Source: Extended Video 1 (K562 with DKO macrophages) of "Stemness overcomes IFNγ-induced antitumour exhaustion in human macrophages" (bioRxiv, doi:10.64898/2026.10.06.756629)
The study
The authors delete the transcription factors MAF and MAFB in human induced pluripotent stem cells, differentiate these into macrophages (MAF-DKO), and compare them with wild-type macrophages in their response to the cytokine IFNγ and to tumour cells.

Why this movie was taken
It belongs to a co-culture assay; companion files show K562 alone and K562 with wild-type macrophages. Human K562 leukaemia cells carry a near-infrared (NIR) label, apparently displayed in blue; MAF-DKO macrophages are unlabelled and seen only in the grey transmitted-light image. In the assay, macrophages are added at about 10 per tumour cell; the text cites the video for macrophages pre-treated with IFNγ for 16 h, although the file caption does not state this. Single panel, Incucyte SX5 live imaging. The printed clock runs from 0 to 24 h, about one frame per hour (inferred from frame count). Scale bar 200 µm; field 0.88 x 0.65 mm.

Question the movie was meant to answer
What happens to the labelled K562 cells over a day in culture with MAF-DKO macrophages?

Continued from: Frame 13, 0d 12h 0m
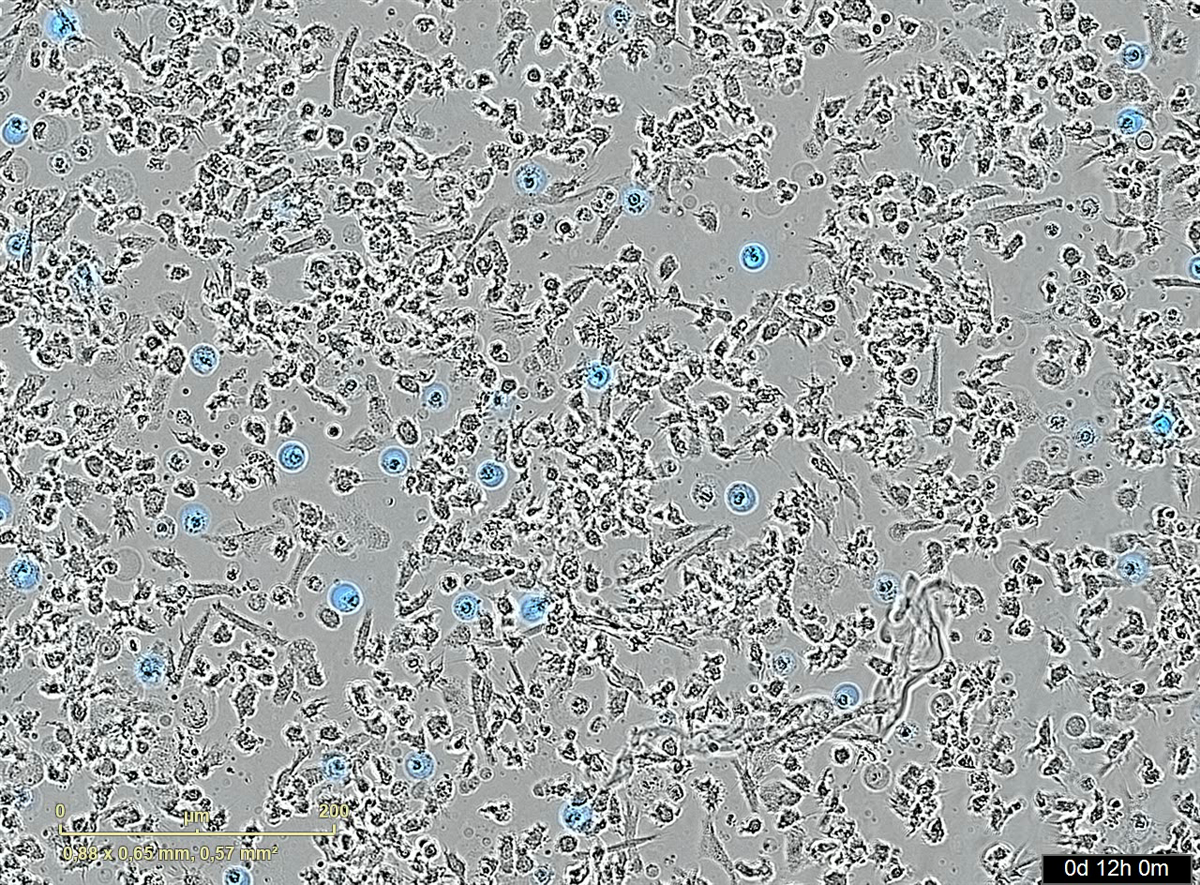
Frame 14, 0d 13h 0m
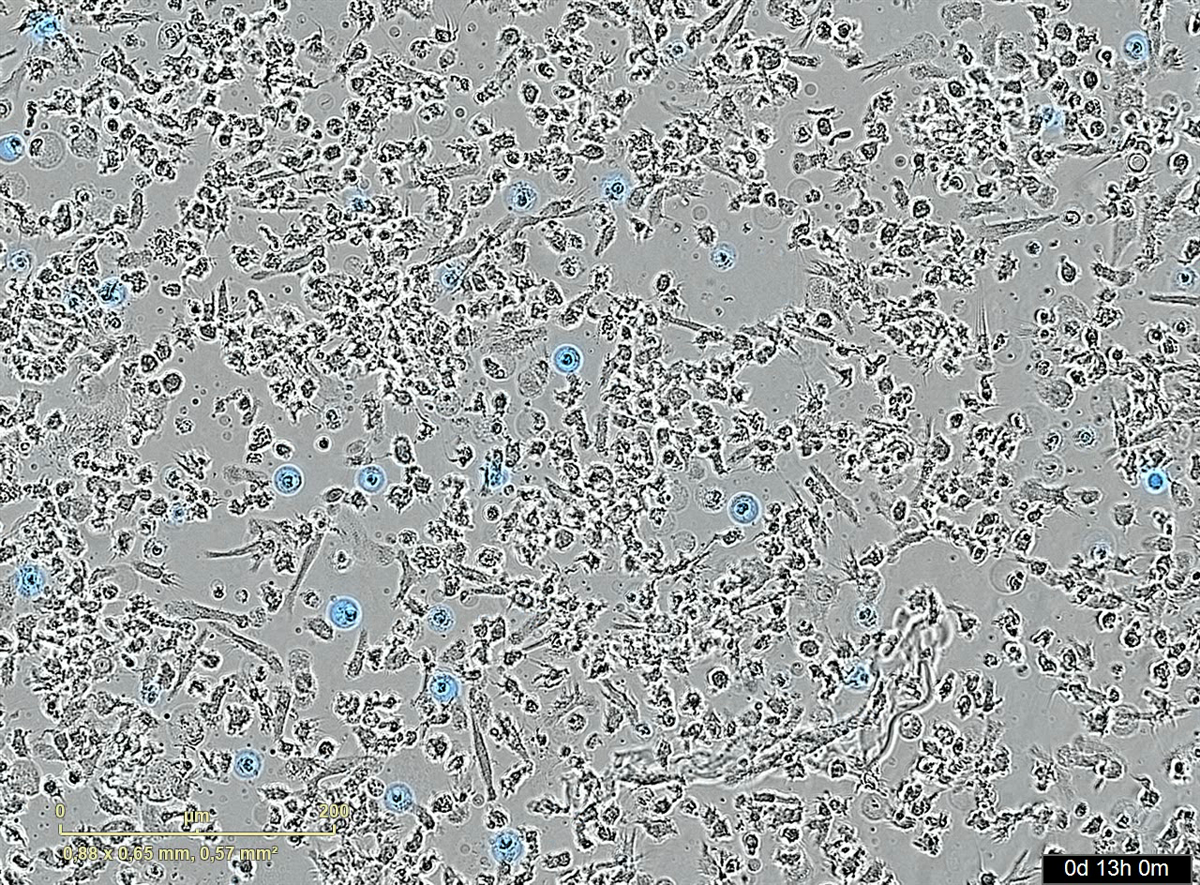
The K562 population keeps shrinking, from about 40 labelled bodies to 30–35, and many of those left are faint. Fading of individual cells now carries more weight than the small hourly drop in number.

Dye loss probably follows membrane failure. A strongly labelled K562 cell alone in an open gap at 12 h appears to have become a smaller, pale, granular body by 13 h, slightly displaced but with no macrophage touching it. Near the central clump, a faintly labelled swollen cell is apparently replaced by an unlabelled, translucent balloon; this would fit an emptied K562 cell, although other unlabelled balloons predate the loss of label. Secreted toxic factors or delayed death after earlier contact could explain the isolated case.

Contact may still contribute: a smooth cell at the clump's edge has become a ragged NIR patch over macrophages, consistent with rupture, uptake or overlap. The large ballooned cell in the gap below has held its swollen form, off-centre core and nearly all its label since 10 h, so swelling can precede dye loss by at least three hours. The macrophages remain contracted and spiky.

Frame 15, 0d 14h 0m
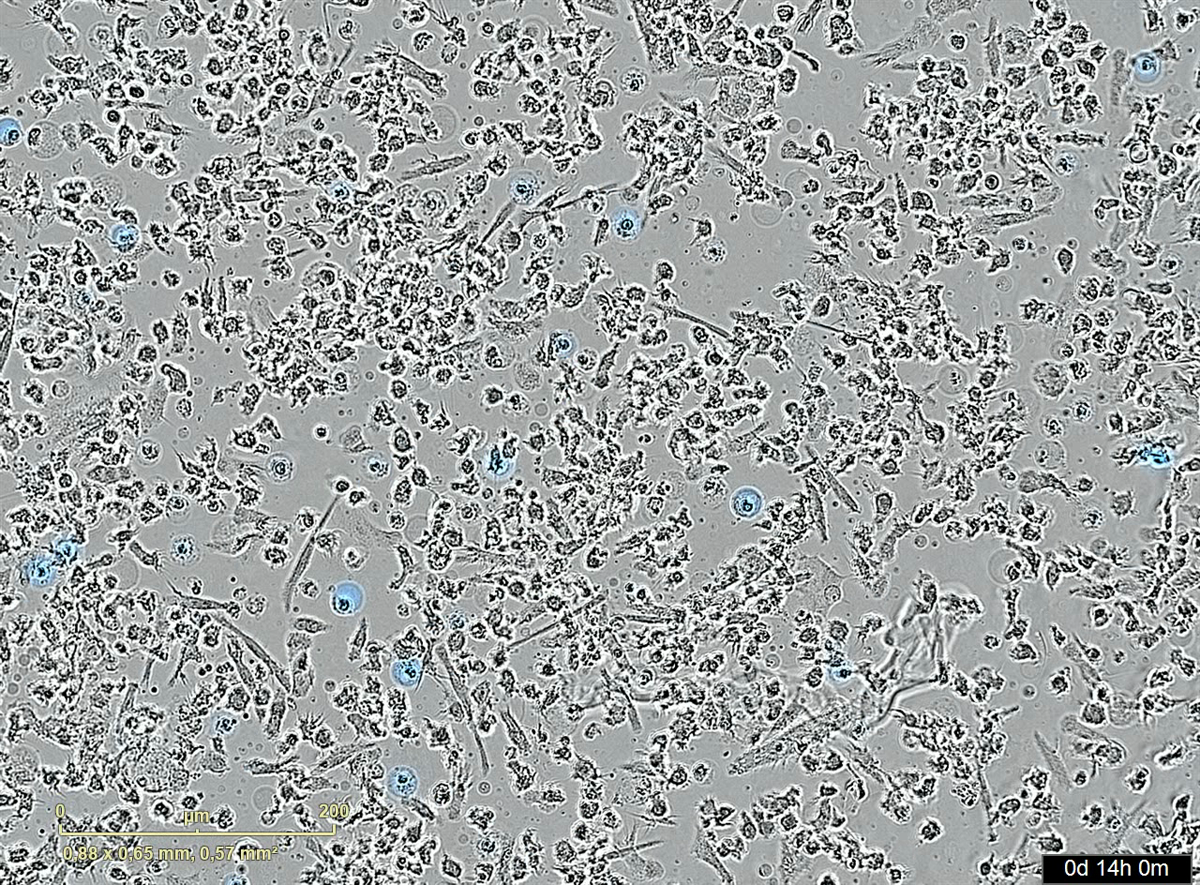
The K562 cells are still dying: labelled bodies fall from 30–35 to about 25, many barely labelled, and total label is now only about a fifth of its 9 h level.

Dye loss is the clearest step this hour. In the open area left of centre, two separate K562 cells that were smooth and labelled at 13 h are now pale, granular bodies with little NIR signal in almost the same places, probably because their membranes have failed and dye has leaked. The isolated gap cell that had paled at 13 h has faded further. None is visibly wrapped by a macrophage, again favouring lysis over engulfment. In the gap below the two cells, the large swollen K562 cell keeps its smooth, label-filled form. Its core has merely shifted along the edge, and it has been off-centre since 10 h, so this is persistence, or rotation, rather than a new step; its label has dipped by about a quarter.

Near the central clump, the ragged patch now shows a rounded, labelled outline with dark bodies over it, favouring overlap with a swollen cell over uptake. At the right, a compact bright cell has become a ragged smear among macrophages, so rupture or uptake there remains possible.

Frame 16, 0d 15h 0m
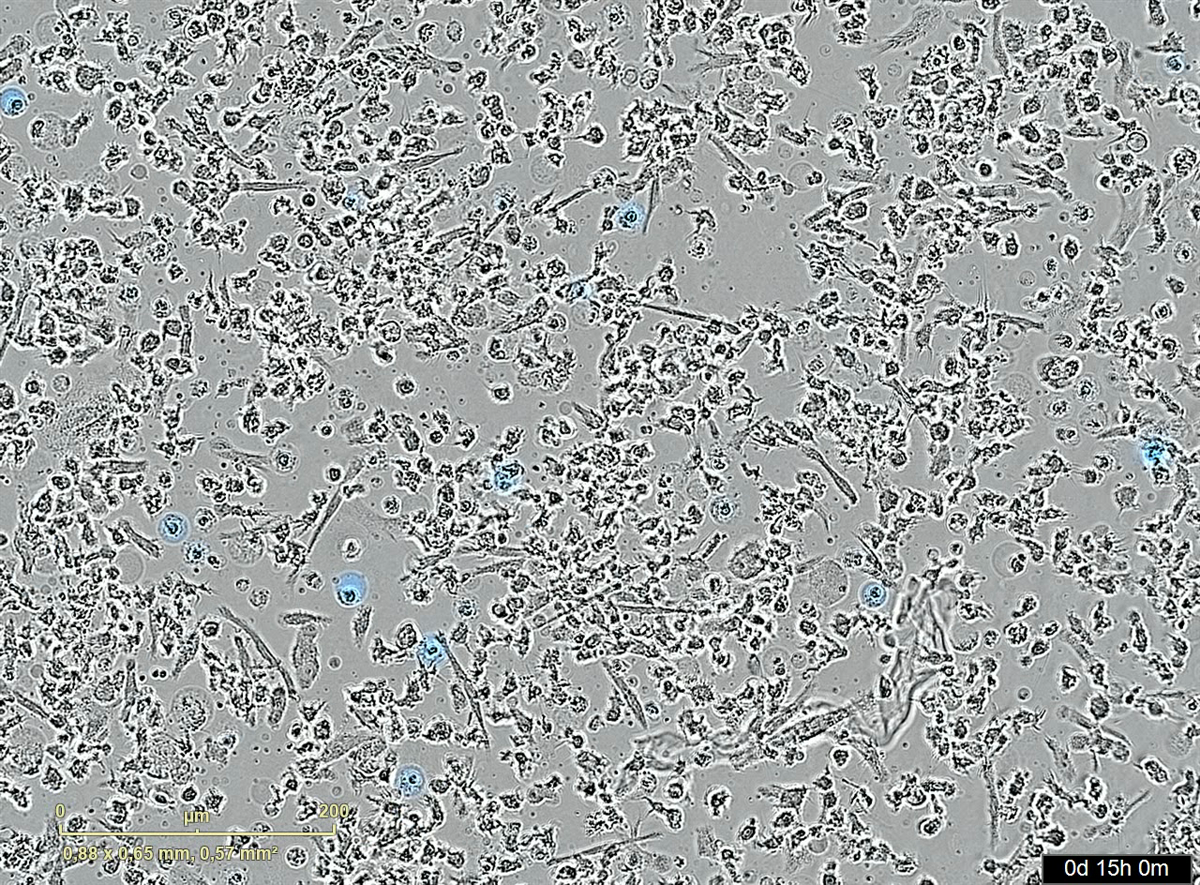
The K562 cells keep dying, and labelled bodies drop from about 25 to roughly 15–17, nearly half of them barely labelled. The clearest loss is in the open area above the large ballooned cell: a faintly labelled, haloed cell stays in almost the same place and keeps its outline, but its remaining NIR signal is gone. The cell body therefore outlasts its dye, as expected if a failed membrane leaks its contents, and no macrophage wraps it.

The ballooned cell itself remains strongly labelled with its core still against one edge. It has looked this way since 10 h, so the swollen state can last at least five hours before the label is lost.

Two labelled cells at the left clump's edge are no longer there, and a swollen, labelled cell now lies in the adjacent gap. One may have detached, so contact there need not mean capture. The ragged smear among macrophages on the right stays bright, consistent with retained debris or uptake, which cannot be separated here.

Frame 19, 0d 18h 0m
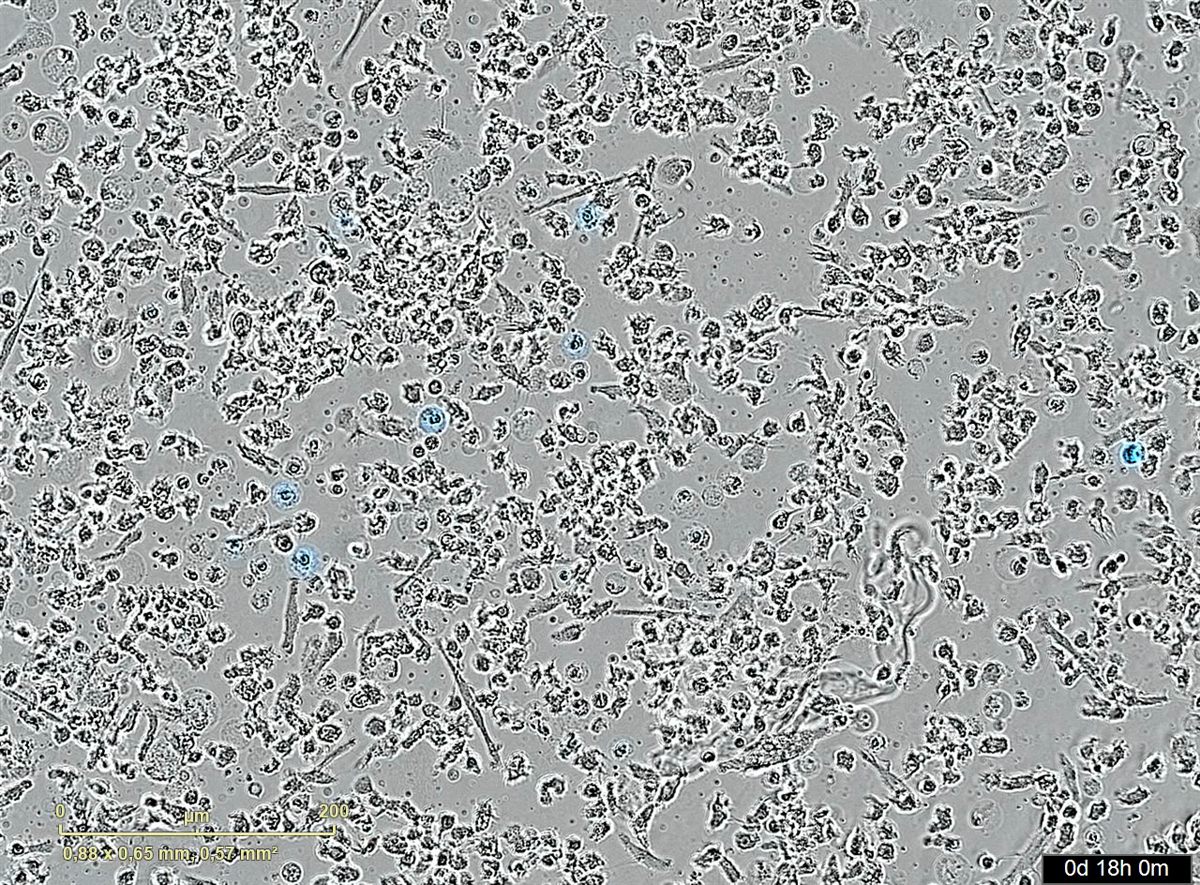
The K562 cells are nearly lost from the labelled population: about 15–17 labelled bodies at 15 h fall to 11–12, then 9, then roughly 8 at 18 h, so the hourly loss slows as few remain.

Late swelling again ends in dye loss, at very different speeds. The ballooned cell in the lower-left gap still holds strong label at 16 h, then loses about a third of it by 18 h, when it is a dim, uneven body beside what appears to be the same elongated macrophage; its membrane probably leaks over hours. At the left edge, loss is abrupt: a smooth, bright swollen cell at 17 h is, an hour later, an unlabelled ringed body of slightly smaller size with a small dark core, still beside the same large granular balloon. Rupture within the hour fits this well, and no macrophage wraps it.

The ragged smear on the right has become a compact, very bright body from 16 h onward. That argues against loose debris and fits a shrunken cell with an intact membrane, or one held inside a macrophage. The macrophages remain contracted and clumped, and no K562 recovery is visible.

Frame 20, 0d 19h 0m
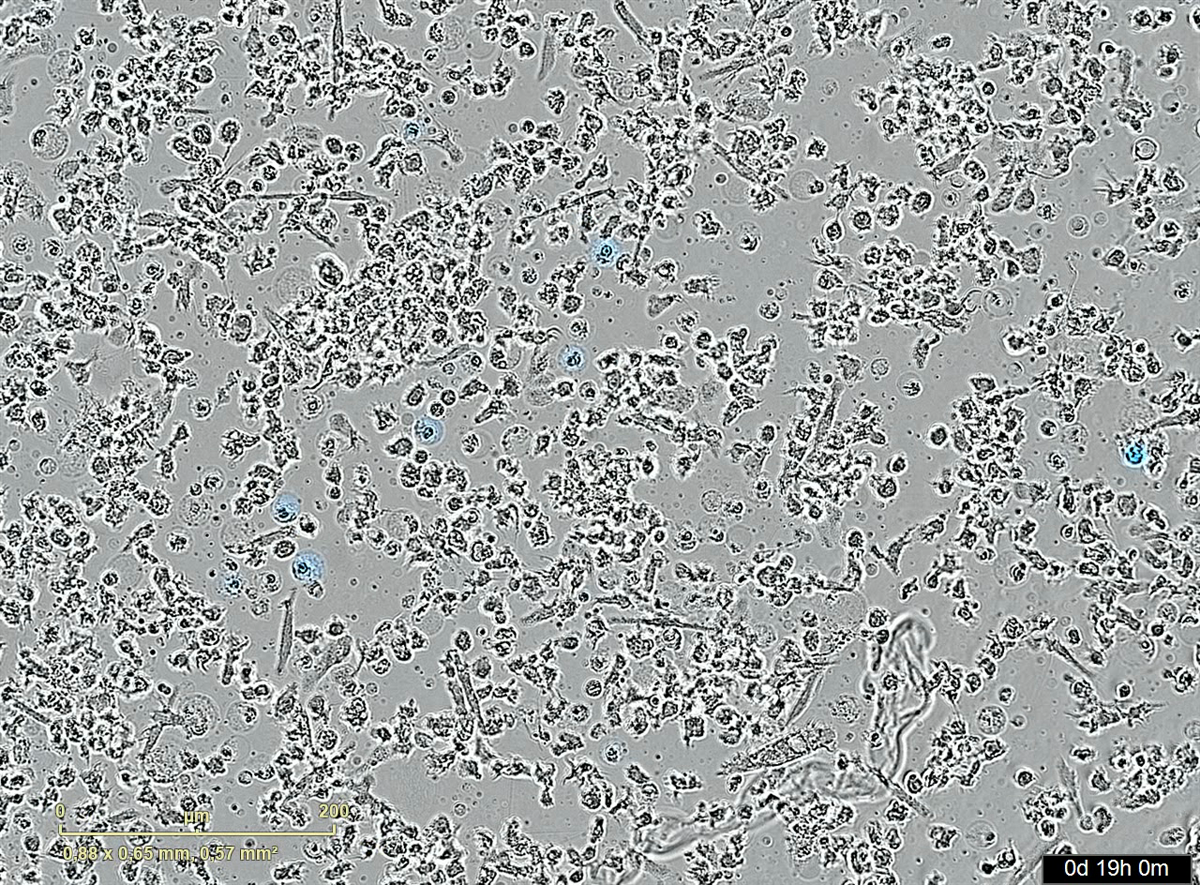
The few remaining K562 cells are still deteriorating, but their number has levelled off at about 8–9 labelled bodies, within counting error of 18 h. The change this hour is within individual cells. In the gap below the large macrophage clump, a swollen K562 disc, already ballooned with an off-centre core at 17 h, becomes paler and loses roughly a third of its label. In the same gap, another swollen, granular cell also pales slightly while its core moves from near the centre to one edge, which could be rotation. Both fit slow leakage from cells that had swollen earlier rather than fresh swelling, and neither is wrapped by a macrophage.

The compact bright body on the right keeps its place among macrophages but looks uneven. Its total label dips by only about a fifth, within its spread over earlier hours, so overlap by a macrophage explains this more simply than leakage or digestion.

The macrophages remain contracted and have regrouped, drawing into a dense, bristling clump on the left and leaving open gaps beside it. They probably remain motile, though loose material has also shifted, so some displacement may be passive.

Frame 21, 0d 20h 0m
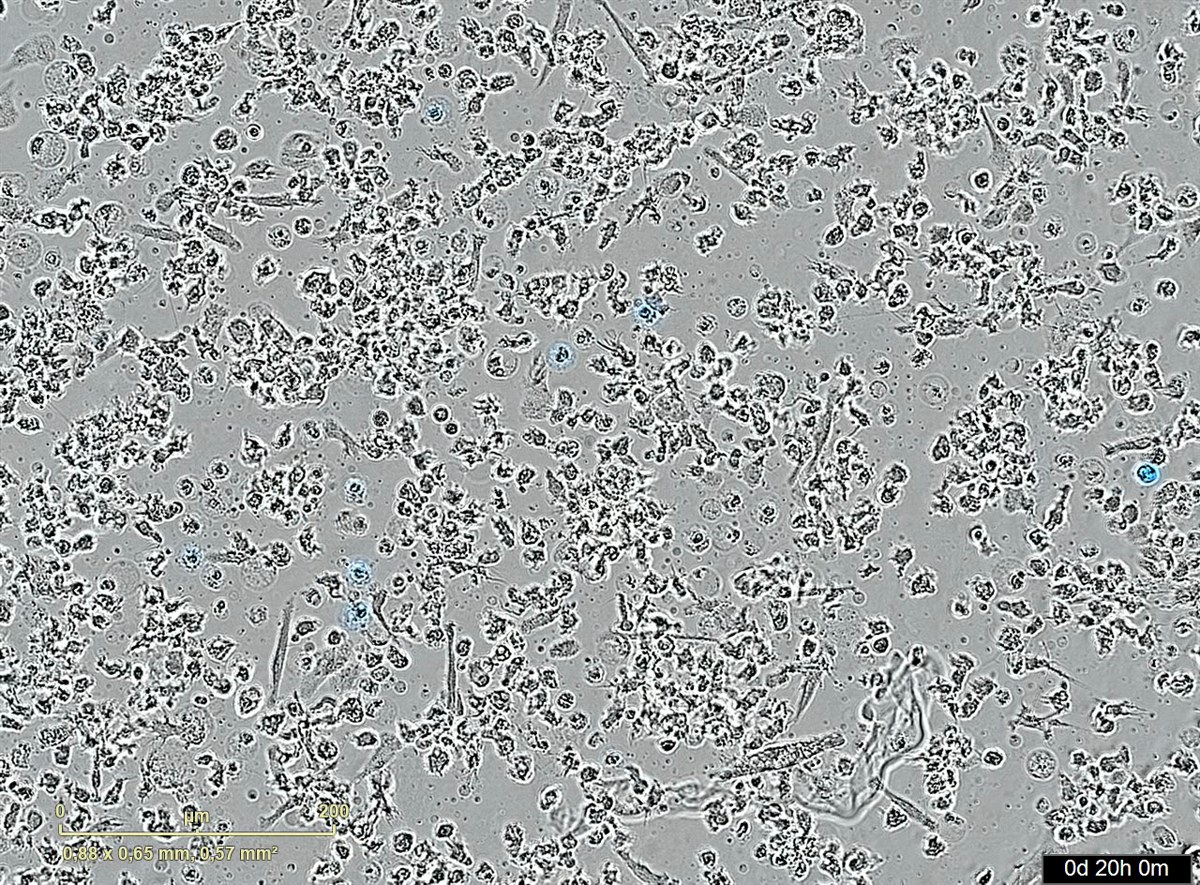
The remaining K562 cells are still failing, but their number holds at about 8–9 labelled bodies, so this hour changes their condition more than their count. In the gaps left of centre, the smooth, label-filled discs of 19 h are no longer present; three paler labelled cells with granular or ragged centres lie in the same region. They have shifted too far to match one by one, but this fits the dye leakage from swollen cells seen earlier. Near the central clump, one swollen cell keeps its label and place, so leakage timing varies between cells.

The compact body on the right is round and bright again, so its dimming at 19 h was probably overlap or focus rather than leakage or digestion. It may be a shrunken, dye-retaining cell, or one inside a macrophage.

Macrophages continue to regroup: a new cluster has gathered against the large left-hand clump, widening nearby gaps. Cell–cell adhesion and contraction could drive this, with some passive drift.

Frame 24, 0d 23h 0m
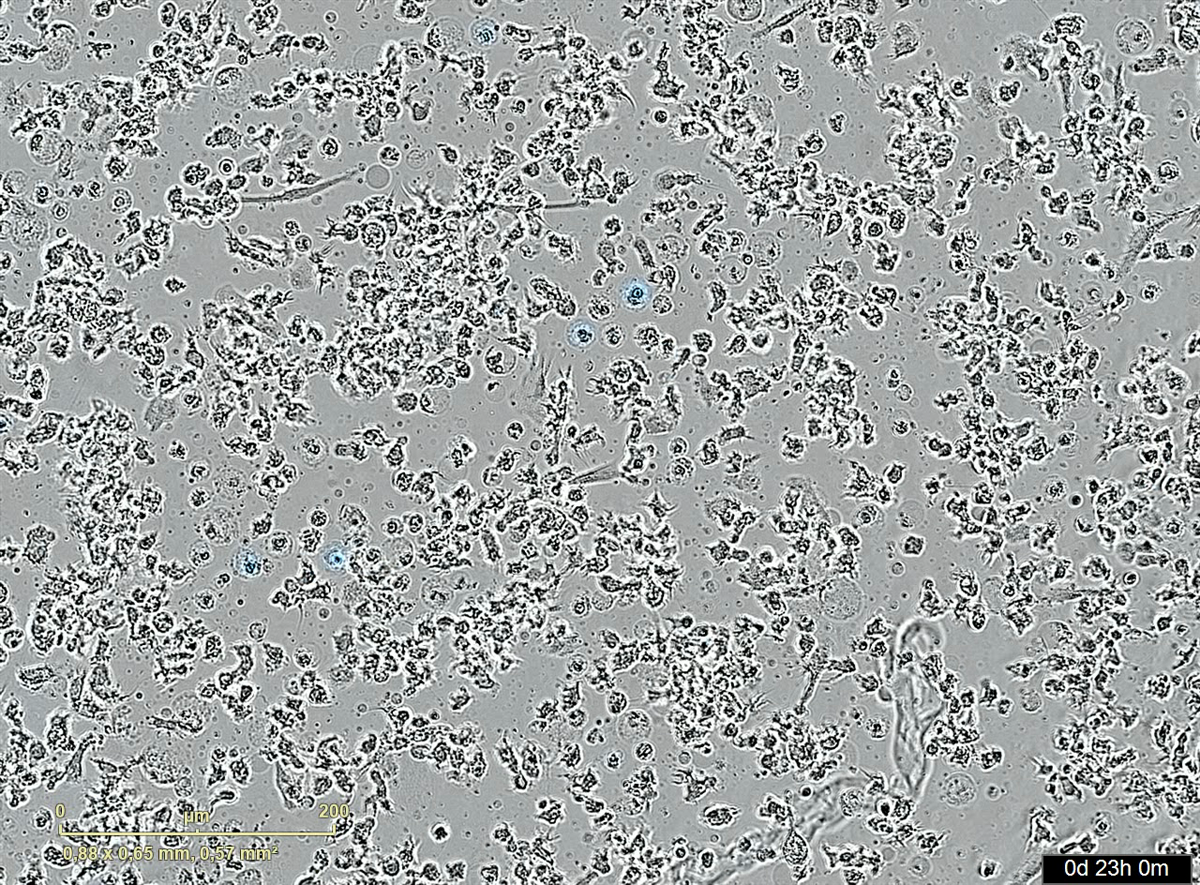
The K562 cells have almost disappeared as a labelled population, with 8 at 20 h and only 5–6 in view now, but not all of this last drop is death. The compact bright body on the right shifts to the field edge by 22 h and is gone at 23 h, so it probably drifted out with its label intact; another labelled cell is now barely in view at the left edge. Genuine dye loss is likely for one pale cell in the left gap, apparently replaced by 21 h by an unlabelled ringed body nearby.

The survivors leak slowly. Two labelled cells in that gap repeatedly change spacing, showing they are not firmly held. Beside the central clump, a ragged cell of 20 h is now probably the smooth, label-filled disc, favouring overlap over uptake.

Unlabelled granular balloons persist, so macrophages have not cleared all the corpses. They keep regrouping into dense, spiky clumps. Attributing the K562 loss to them needs the K562-alone control.

